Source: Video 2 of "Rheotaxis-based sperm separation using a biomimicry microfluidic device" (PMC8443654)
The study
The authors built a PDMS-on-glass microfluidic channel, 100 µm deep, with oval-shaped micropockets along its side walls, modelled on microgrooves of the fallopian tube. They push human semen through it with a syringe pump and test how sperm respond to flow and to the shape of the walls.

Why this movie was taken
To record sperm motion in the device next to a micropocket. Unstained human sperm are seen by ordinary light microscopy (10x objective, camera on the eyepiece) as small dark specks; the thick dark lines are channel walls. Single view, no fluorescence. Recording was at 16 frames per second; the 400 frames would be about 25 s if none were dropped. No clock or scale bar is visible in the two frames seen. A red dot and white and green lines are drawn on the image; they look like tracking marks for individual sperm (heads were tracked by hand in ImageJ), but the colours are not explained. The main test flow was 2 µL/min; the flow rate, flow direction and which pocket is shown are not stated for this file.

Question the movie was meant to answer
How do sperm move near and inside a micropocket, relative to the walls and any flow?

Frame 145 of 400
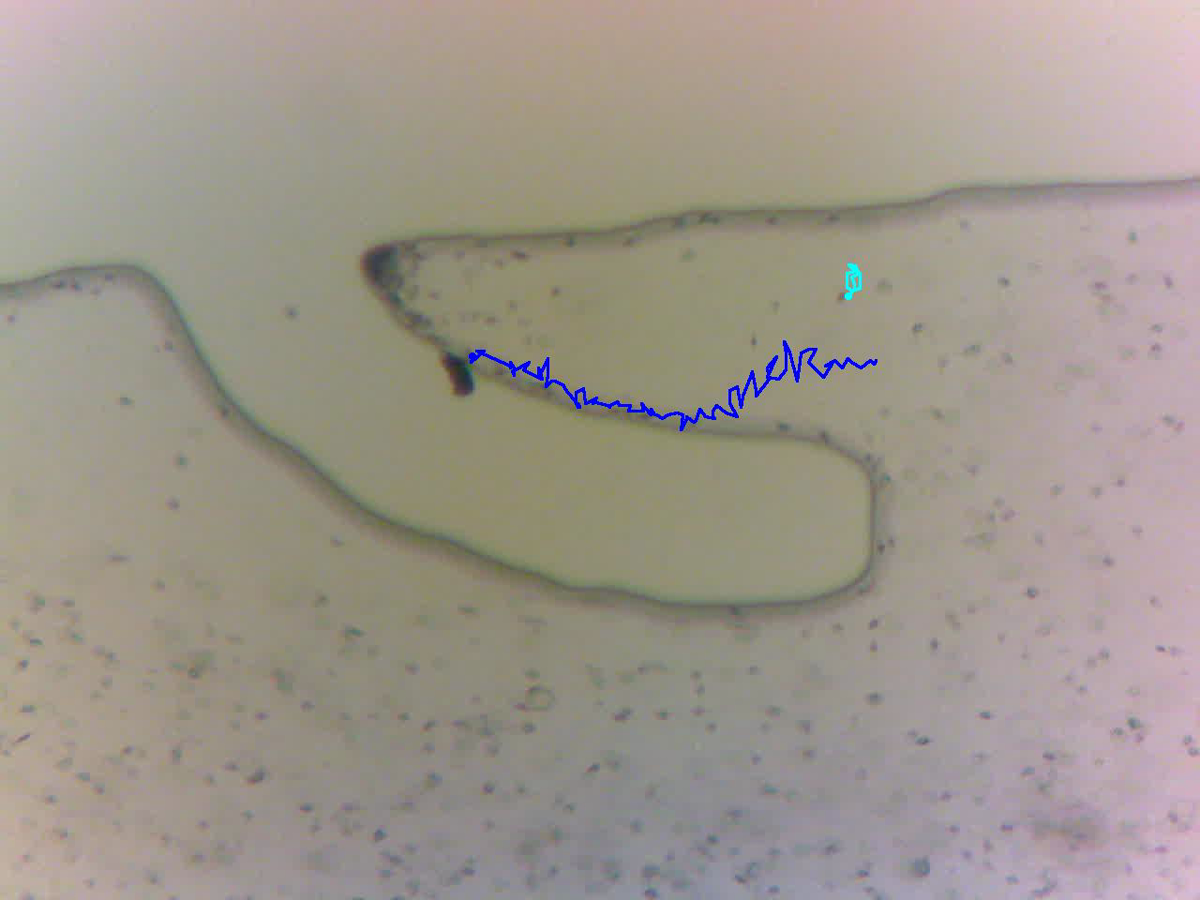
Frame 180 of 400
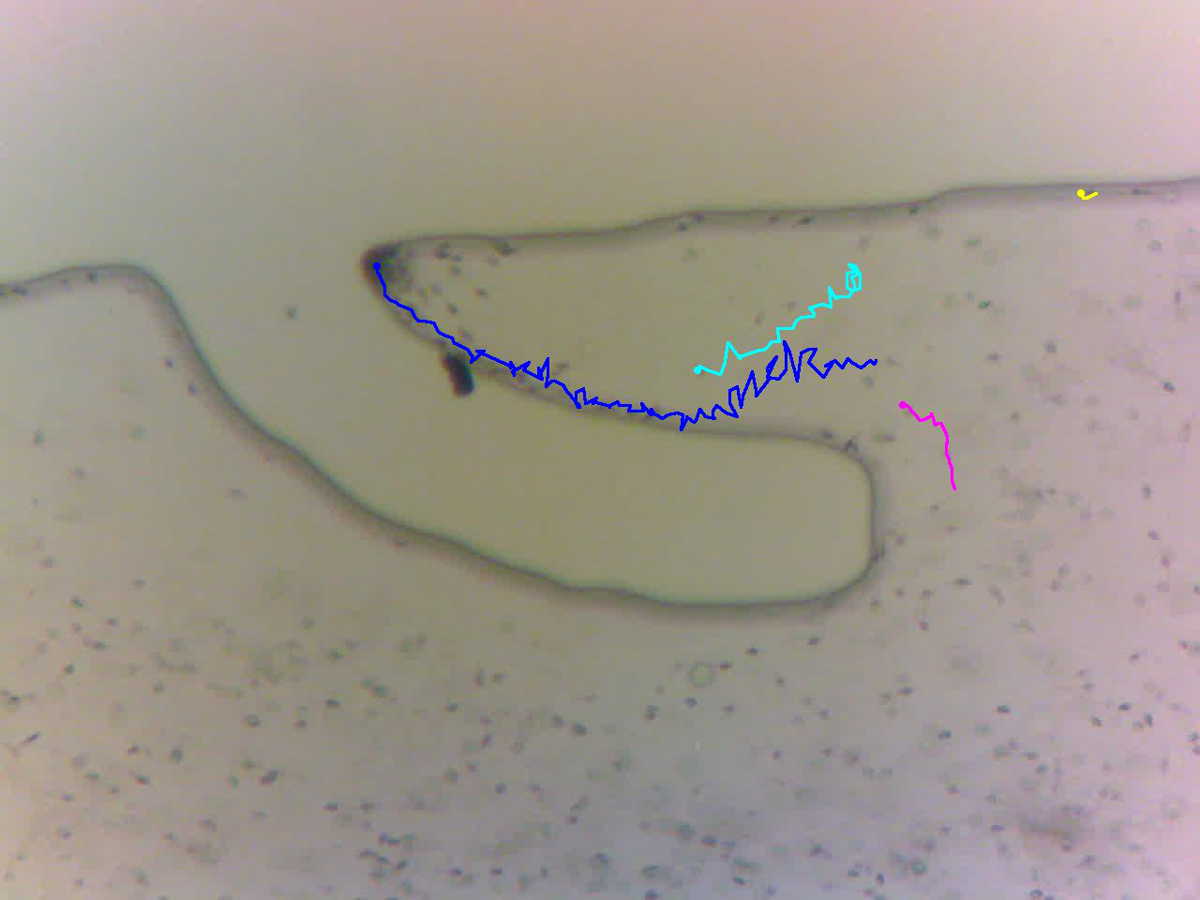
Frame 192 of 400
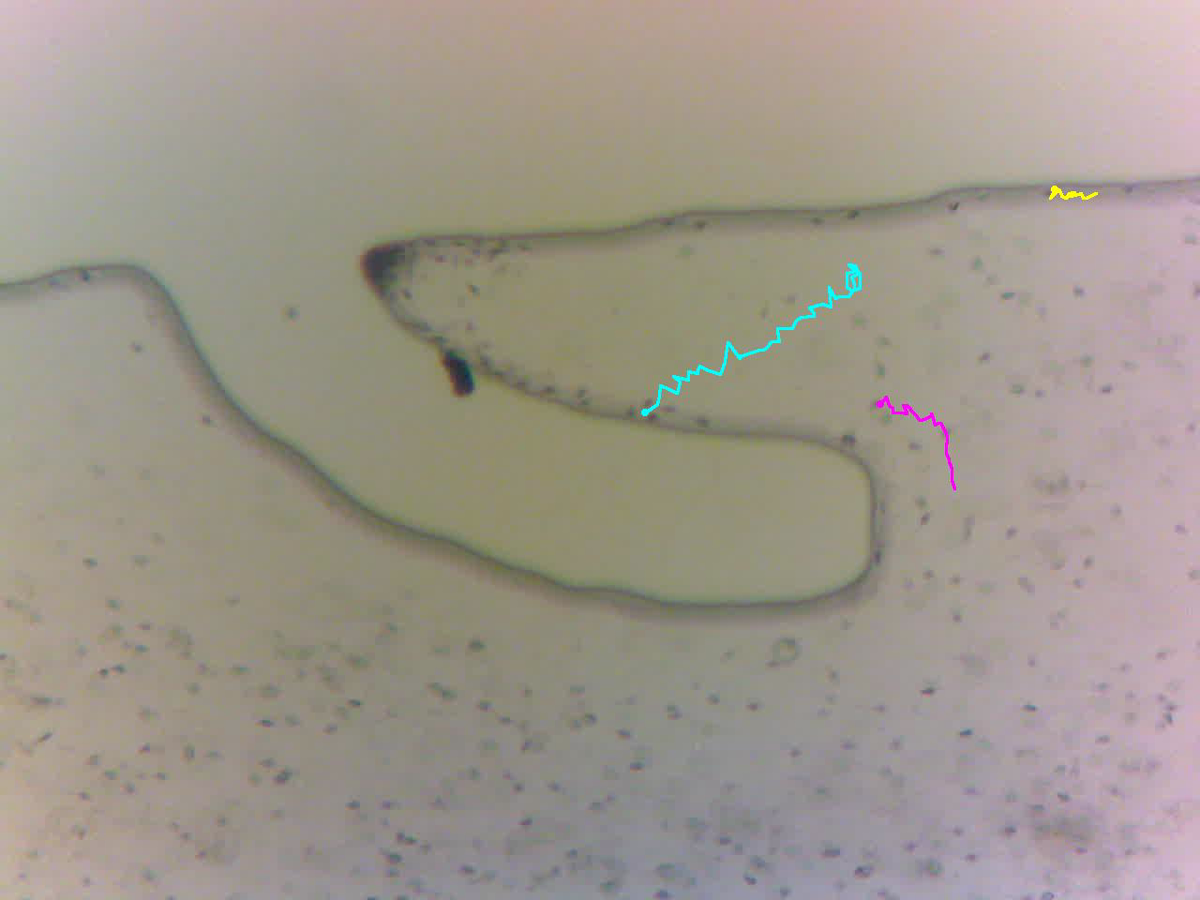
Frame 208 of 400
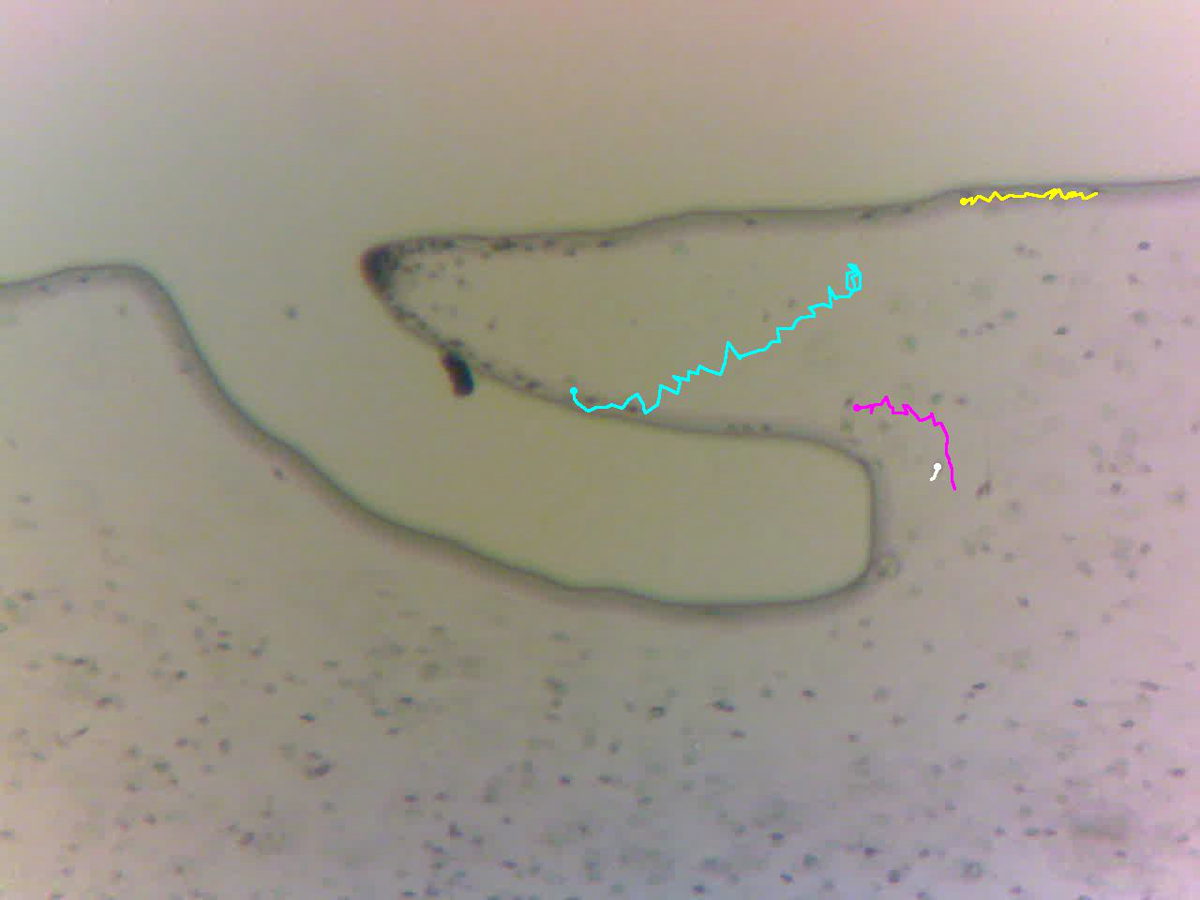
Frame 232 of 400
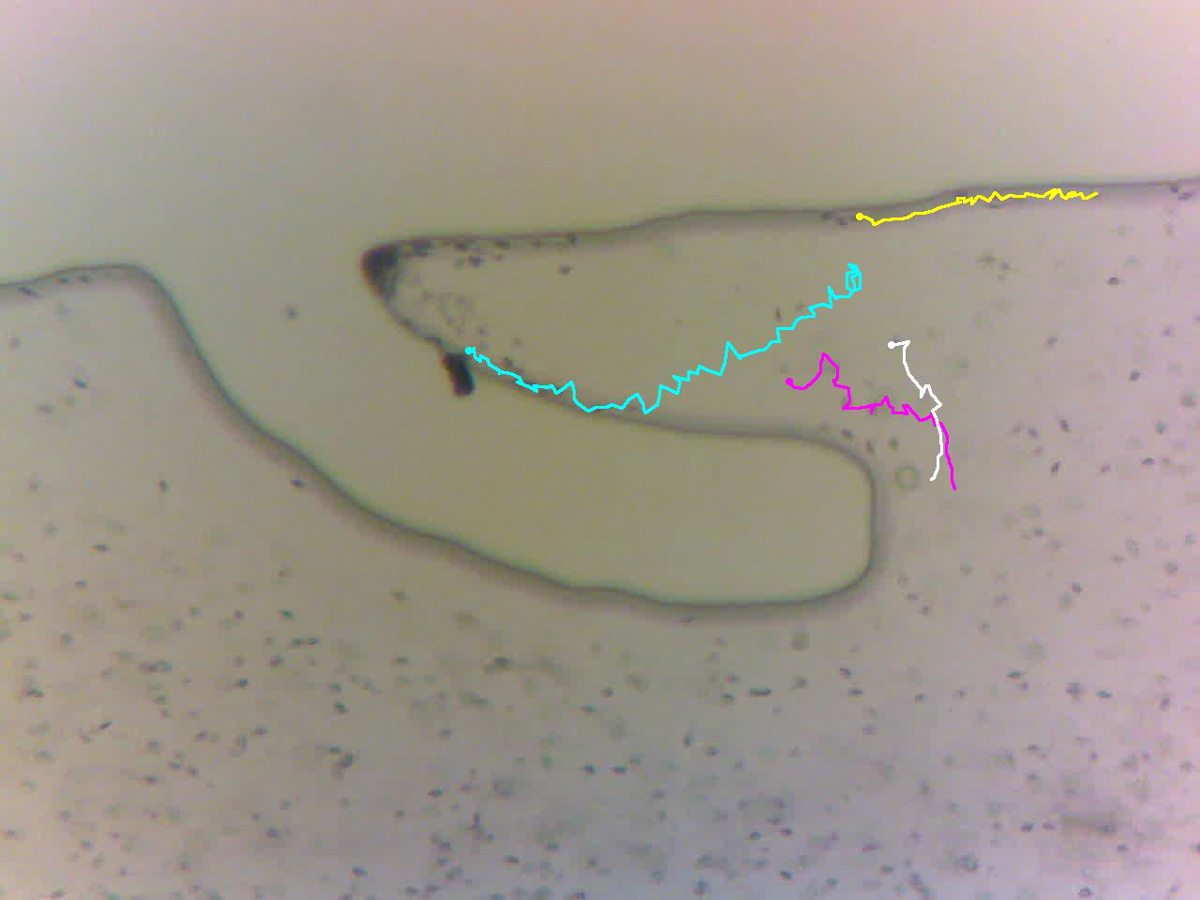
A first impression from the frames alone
The tip may be a U-turn: sperm may go in along one wall, round the apex, and out along the other. In the frames, the second and fourth marked cells go tipward along the finger's inner wall. Files of unmarked heads run outward along the outer wall (about frames 141-234 and 331-400), while the tip stays equally packed. A cell that never lets go of the PDMS would have the wall on the same side throughout this circuit. The notes treat arrivals and departures as separate events set by contact angle. A continuous wall-following loop would explain a steady crowd, a two-way outer wall and no net trapping together. Sperm are known to follow surfaces and to slow in corners. That the same cells make the turn is my inference. The first and sixth cells enter along the outer wall, so any circuit is not exclusive, and they predict matching outward traffic on the finger's wall.

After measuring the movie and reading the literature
Sperm enter pocket along walls, leave off-wall
Near the blind tip of one pocket in one film, most tracked sperm touching either wall moved toward the tip (60 of 85 tracks) while most of those a little off the outer wall moved out (37 of 58), which speaks against sperm hugging the wall round the tip, although no single sperm could be followed through the turn.

The question was whether sperm reaching the blind tip slip round it and leave along the opposite wall without letting go. The decisive test, following one cell through the apex, cannot be run: the tip is too packed. A second test, tracing leavers backward, was run and was inconclusive. Of 16 leavers picked up on the outer wall inside the pocket, 3 could be traced to clearly off the wall and none to the apex. What follows describes the population only.

The traffic the first reader saw is real. Heads stream tipward along the finger's inner wall, and files run outward along the outer wall, most plainly in frames 96-230 and 314-400. The frame is stable, and drawn overlays were masked.

But the outward files belong to the outer half of that wall. Near the tip, sperm in contact with either wall mostly go inward: tipward against outward, 34:5 of 43 tracks on the finger wall and 26:9 of 42 on the outer wall. Off the outer wall the direction flips, 6:12 of 24, then 5:15 of 22. A measure that needs no tracking agrees for the finger wall (-0.129), the lane beside the outer wall (+0.107) and the centre (+0.113). It is weak at the outer wall itself (-0.048, p 0.055) and null beside the finger. In the first half of the film the near-wall outer tracks are almost balanced, 15:12.

So wall-hugging as the main route is unlikely, not excluded. The return stream does lie on the outer side, and a loose loop a few pixels off the wall would fit. In frames 295-335, off-wall streaks run outward just before files appear on the wall farther out, and one cell clearly changes from off-wall to wall. Some traces on the finger wall run outward, stall and return to the tip. How common either is was not counted.

The cause is untested. The paper's simulation draws closed streamlines at the pocket mouth (Fig 2B), so flow may matter there. One eddy would not send both walls inward, but flow at the tip was not measured, and floor or ceiling swimming is possible.

There is one recording only; Video 1 is the same footage. The paper reports wall entry, corner accumulation and boundary-following exit for about half of isolated sperm, but no lanes or exit wall. The nearest paper opened is PMC7299960, opposed lanes of human sperm in straight channels. A blind pocket with both walls inward is a modest new case, for sparse labels and passive beads to test.

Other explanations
(1) Wall-hugging U-turn as the main route: about 15%. Against: contact tracks near the outer tip are 26:9 tipward and no continuous outward line from the apex is seen. For: 13 of 16 leavers were never traced more than 12 px off the wall, the return stream lies on the outer side (+0.107 beside the outer wall, about 0 beside the finger), and 9 of 42 contact tracks do go out. A loose loop detached by a few pixels is compatible with the lane map. (2) Reversal on the wall of arrival: about 10% as a main exit route; at least one V-shaped trace near x=560, frames 125-160, looks like it, but could be two cells meeting. (3) Fluid carrying cells: about 10%. For: the paper's own simulation draws closed streamlines at the pocket mouth (Fig 2B). Against: two inward walls with an outward core are not one eddy, and slow objects at mid-pocket drift only a few tenths of a px/frame. Flow at the tip, including flow made by the cells, was not measured. (4) Projection: the channel is 100 µm deep, so off-wall cells may be on floor or ceiling; not excluded and compatible with the map. (5) Tracking or overlay artefact: about 5%; controls in checks.

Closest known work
Nearest: PMC7299960 (opened passages): human sperm crowded in straight rectangular channels form four lanes, each opposite to its neighbour, by collisions in corners and two cell types. Same: opposed lanes beside a wall. Different: there the two sides run opposite ways and depend on handedness; here both walls of a blind pocket run tipward. PMC8443654 (opened): source; wall entry and boundary-following exit reported, no lanes. PMC4876399 (opened passages): bull sperm concentrate in corners. PMC8225031 (opened passages): review of wall and corner following. PMC4448824 (not opened, abstract): model of sperm scattering at a backstep. Guidobaldi 2014 was seen only as a reference. Left as new: only the two-walls-in, off-wall-out pattern in one pocket of one film.

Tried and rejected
Gate counting on linked tracks: too few unbroken tracks, and at x=480 it even gave 1 in and 3 out on the outer wall. Tracing leavers back to the tip: inconclusive. Video 1 as a replicate: same footage, used only to fill overlay pixels. Following individuals round the apex: not resolvable. Physical speeds: not given, because the scale bars of Figs 3 and 4 appear not to agree (by eye). Searches for microswimmer flux loops found nothing relevant. My first draft said leavers 'mostly rejoin' the outer wall from open fluid; the back-trace does not support 'mostly', so it was removed.

